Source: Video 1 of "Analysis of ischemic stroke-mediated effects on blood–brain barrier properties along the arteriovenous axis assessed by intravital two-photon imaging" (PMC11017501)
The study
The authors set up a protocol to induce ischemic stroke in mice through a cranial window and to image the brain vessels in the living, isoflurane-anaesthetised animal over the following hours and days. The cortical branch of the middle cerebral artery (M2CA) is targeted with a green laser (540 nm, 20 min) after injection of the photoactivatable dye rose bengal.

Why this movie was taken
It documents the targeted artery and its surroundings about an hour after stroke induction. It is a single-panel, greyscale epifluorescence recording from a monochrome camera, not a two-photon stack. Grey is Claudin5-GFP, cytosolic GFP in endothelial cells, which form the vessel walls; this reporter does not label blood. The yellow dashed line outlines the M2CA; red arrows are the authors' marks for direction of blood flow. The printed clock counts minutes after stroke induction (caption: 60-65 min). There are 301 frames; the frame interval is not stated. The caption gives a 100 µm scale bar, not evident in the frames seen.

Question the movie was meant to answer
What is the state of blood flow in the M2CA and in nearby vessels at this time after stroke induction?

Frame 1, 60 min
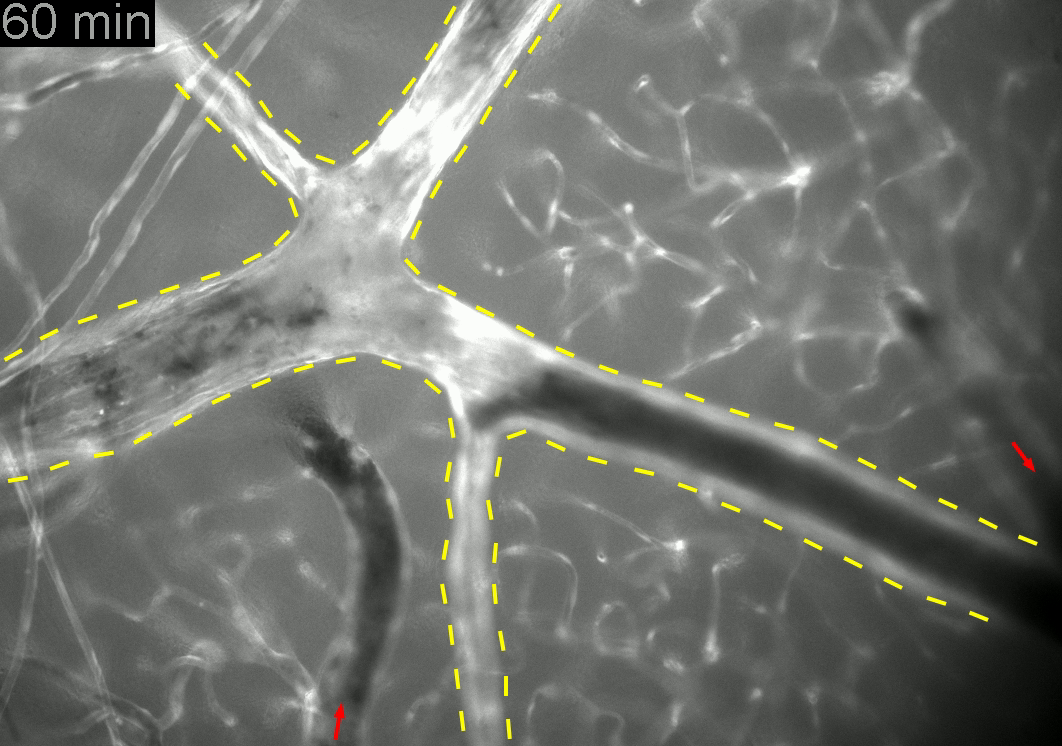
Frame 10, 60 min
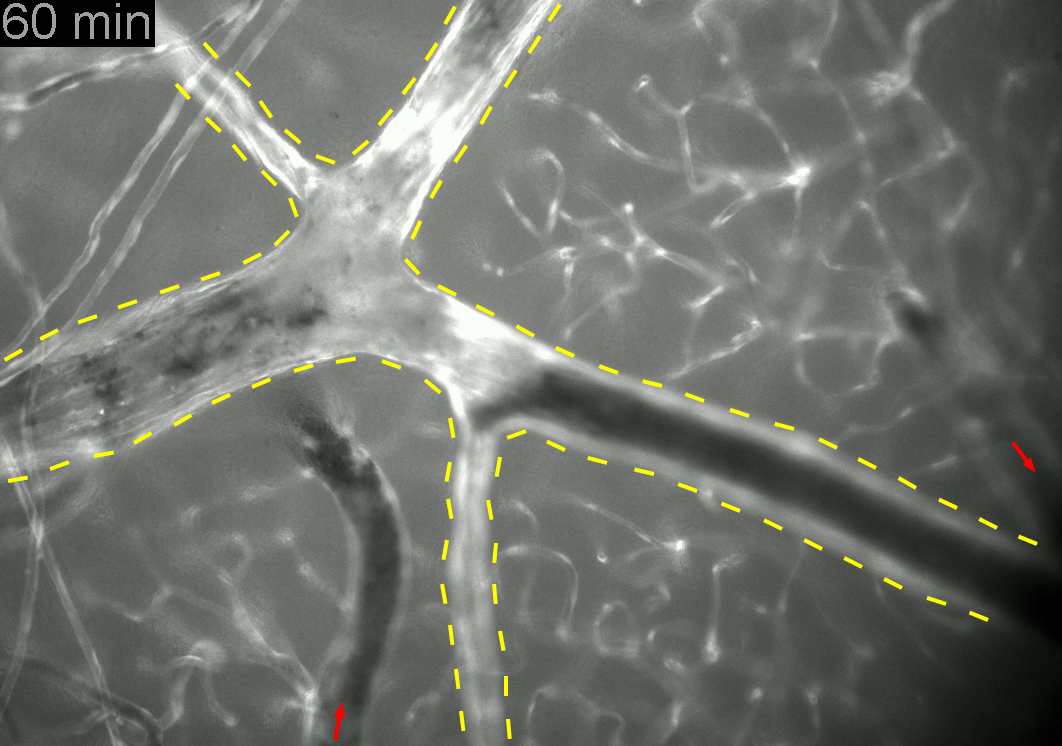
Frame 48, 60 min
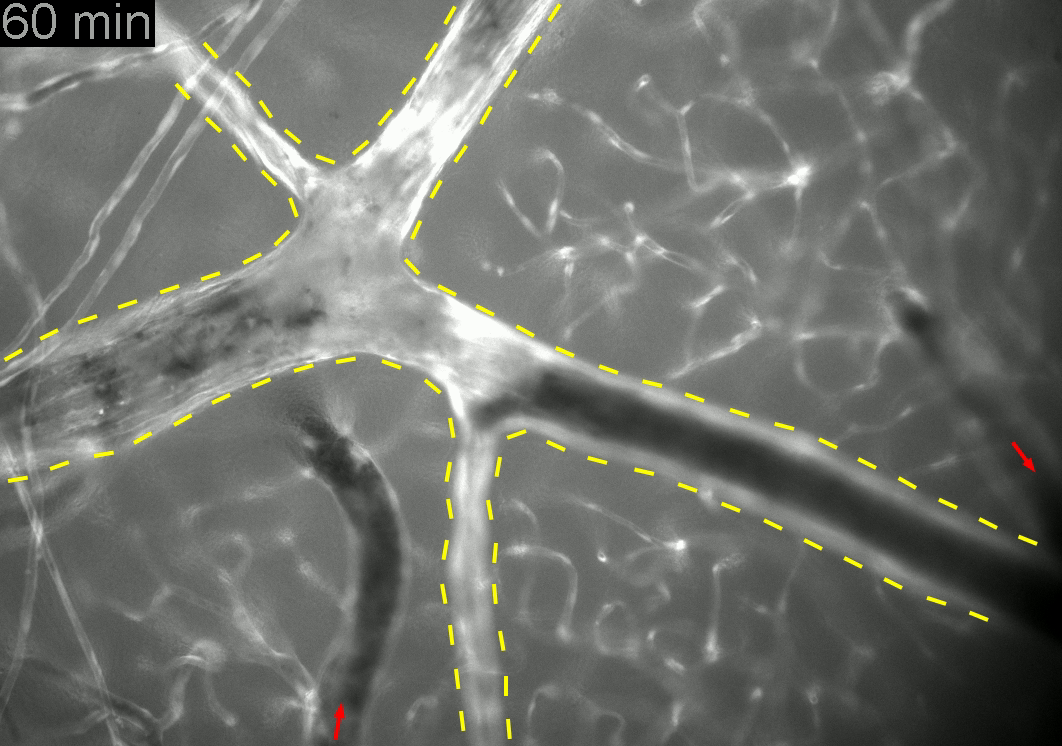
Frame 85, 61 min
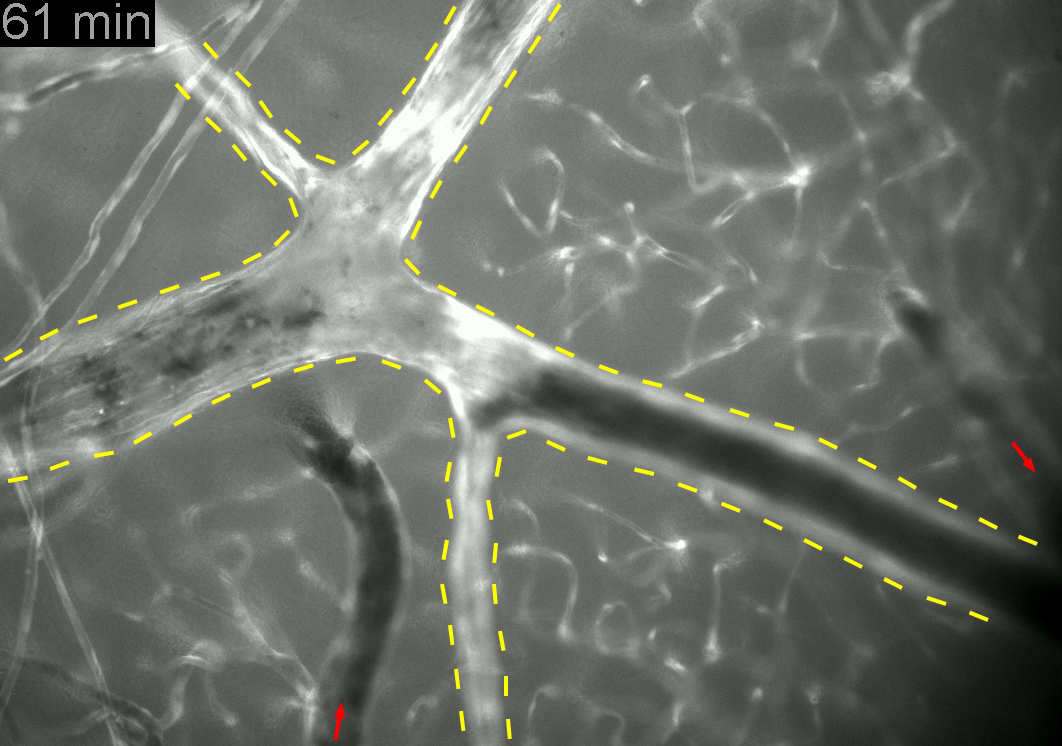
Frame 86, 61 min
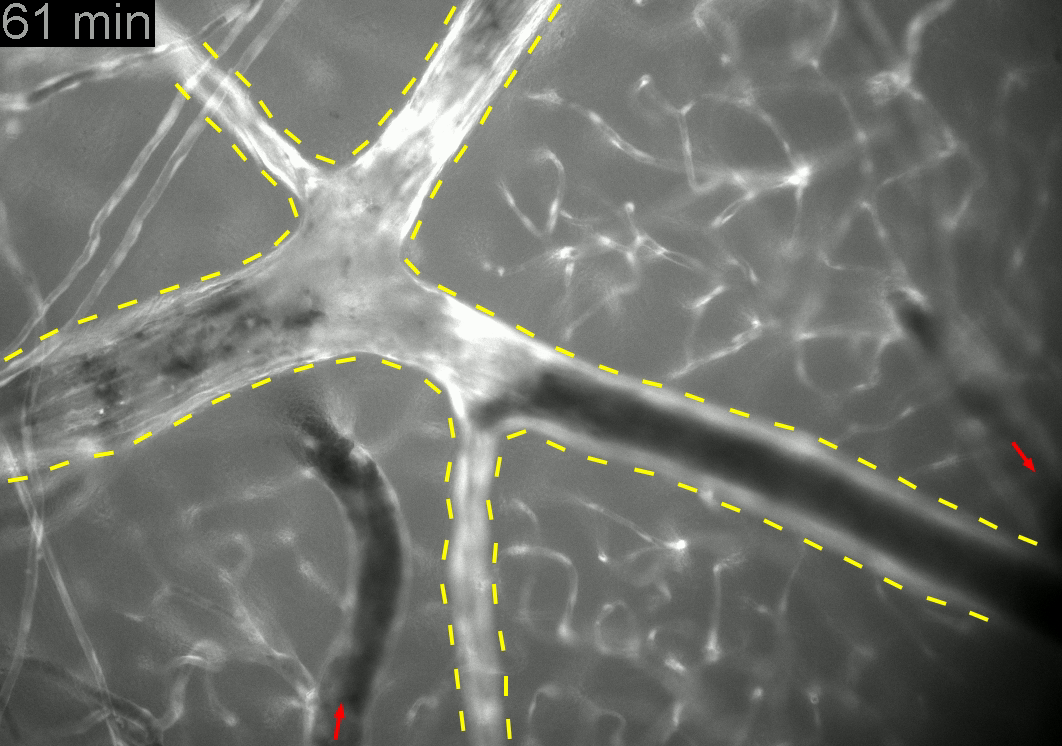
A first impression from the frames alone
Jagged step in endothelial Claudin5-GFP: a dim, streak-poor junction borders very bright endothelium. Seen: the junction is a fairly even grey with few elongated streaks, whereas the wall at the start of the dark branch and of the upper branch is very bright. The border toward the dark branch is serrated along the vessel axis, with teeth about the shape of aligned endothelial cells. It does not move during the movie. Established: GFP is cytosolic here, so a cell with a broken membrane can lose it, and light can also bleach it. Inference: the dim zone could be the illuminated footprint where endothelial cells were permeabilised or detached, with the teeth marking individual cells that survived. Plain bleaching would tend to give a smooth optical edge. If true, the reporter maps which endothelial cells the photothrombosis injured. Alternatives are normal mosaic reporter expression, different depth of the wall, or clot material scattering the light.

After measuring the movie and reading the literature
Patchy vessel-wall glow at a blocked brain artery
At one laser-blocked artery junction in one mouse, the glowing vessel lining is dimmer and smoother than at the start of a neighbouring branch, with a largely fixed, ragged border; uninjured arteries in the same paper show similar patchy borders, so this movie cannot show that the dim patch is damaged cells.

The deciding tests are missing: there is no picture of this junction before the stroke, no dead-cell dye and no record of the laser spot. This mouse was used only for this video. What follows concerns one junction in one animal, and its cause is untested.

The movie shows a blocked branch of the middle cerebral artery about an hour after a light-activated dye was used to clot it. Endothelial cells glow with cytosolic GFP. The first reader noticed a dim, smooth junction meeting very bright wall along a toothed border and suggested that the dim part marks injured cells.

The border is real. The brightness step is present in 301 of 301 frames, and drift is at most 0.15 pixel. The bright collar is at least three times the junction above tissue, a lower bound because it is mostly clipped. Across 68 rows the border wanders along the vessel axis with an SD of 13 pixels; from early to late it shifts by at most 5 pixels in 57 rows and by more in 11. So it is largely, not strictly, fixed.

Several measurements went against the description. Relative texture is lower in the junction than in the left branch (median 0.043 against 0.095), but absolute texture overlaps, few upper-branch tiles were usable, and the bright collar is just as smooth. The junction is brighter than the left branch, and the upper border is weaker and graded.

The paper's pictures pull both ways. Before stroke, 2 of 4 reporter artery fields show bright and dim wall meeting along ragged borders (Figs 3A, 4C), so a toothed step does not need injury. Yet in one post-stroke field the clotted trunk looks smooth with little green, and streaks end unevenly at it, unlike the same trunk before stroke. That supports local loss of signal, though red tracer could hide green in the merged image. Laser bleaching is unlikely by the authors' statement, whose figure could not be opened. The clot region circled in Fig 1C is much larger than this zone, in another animal. The other two movies cannot test the point.

My judgement: patchy expression about 45%, injury-related loss of GFP or cells about 35%, optical effects of clot and lumen contents about 17%, bleaching about 3%. Local endothelial damage in this model is known. What remains is a modest lead, testable by splitting the green channel of the existing before/after stacks.

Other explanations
1) Loss of GFP from, or detachment of, endothelial cells injured by photochemistry (the first reader's reading), about 35%. FOR: in 1 other field (Fig 3G, 30 and 70 min) the trunk at the clot looks smooth and red with little green, and streaks end in uneven points at its border, whereas the matching trunk in Fig 3A has green streaks before stroke. The authors expect local endothelial damage. AGAINST: Fig 3G is a colour merge, so bright red tracer could mask green, and no green-only view is available; similar steps exist before stroke; the collar is as smooth as the junction and the junction outshines the left branch. The clot region circled in Fig 1C spans a large part of the 3 mm window, far more than this dim zone of roughly 150 px, so the border is unlikely to be the light's edge (different animal; spot size not stated).
2) Optics and lumen contents, about 17%: pale clot scatters light and blurs the wall while packed red cells darken the lumen. FOR: the dark branch falls to about 60-80 beyond the collar; texture is low on both sides of the step. AGAINST: junction and collar both lie over a non-dark lumen yet differ at least threefold above tissue.
3) Bleaching by the stroke laser, about 3%: the caption of Additional file 3 says endothelial GFP was not affected by laser illumination; its image was not available. Fading within the movie is only 3-5%.
4) Drift, splice or repeated frames: excluded. Clipping flattens and exaggerates the white look.

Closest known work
Nearest: PMC11017501 (source; methods, results and discussion passages opened): same reporter, model and artery; patchy GFP before stroke; states local endothelial damage. Left as new: only the description of a ragged step at this one junction; its reading as an injury map is untested.
PMC3444343 (opened at endothelial passages): rose bengal plus light gives free radicals, disturbed endothelial function and thrombosis; no reporter imaging in those passages.
PMC8929553 (opened at endothelial/GFP passages): two-photon photothrombosis, avoids irradiating vessel walls to spare integrity; no endothelial GFP in those passages.
PMC5154372 (abstract only): mosaic VWF expression in capillaries and aorta; different gene, no injury.
PMC10581236 (abstract only): targeted capillary photothrombosis; no GFP-loss map in the part seen.
Nine searches of open titles and abstracts found no cell-by-cell map of photothrombotic injury by GFP loss; this is weak evidence of absence.

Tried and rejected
Drift and repeated frames: rejected. Strictly immobile front: narrowed, 11 of 68 rows shift by more than 5 px. Gradient-based front finder: some rows caught the printed dashes or near-tied edges; replaced by fixed levels at 190, 200 and 210. Clear-cut texture difference: narrowed, tile ranges of absolute texture overlap. Dim junction ringed by bright wall: rejected, the left branch is dimmer. Video 3 as control: green 99th percentile falls from 214 to 77 between 33 and 129 min, but red falls too (251 to 156), so bleaching, focus and GFP loss cannot be separated; its inset measurement was saturated and discarded.

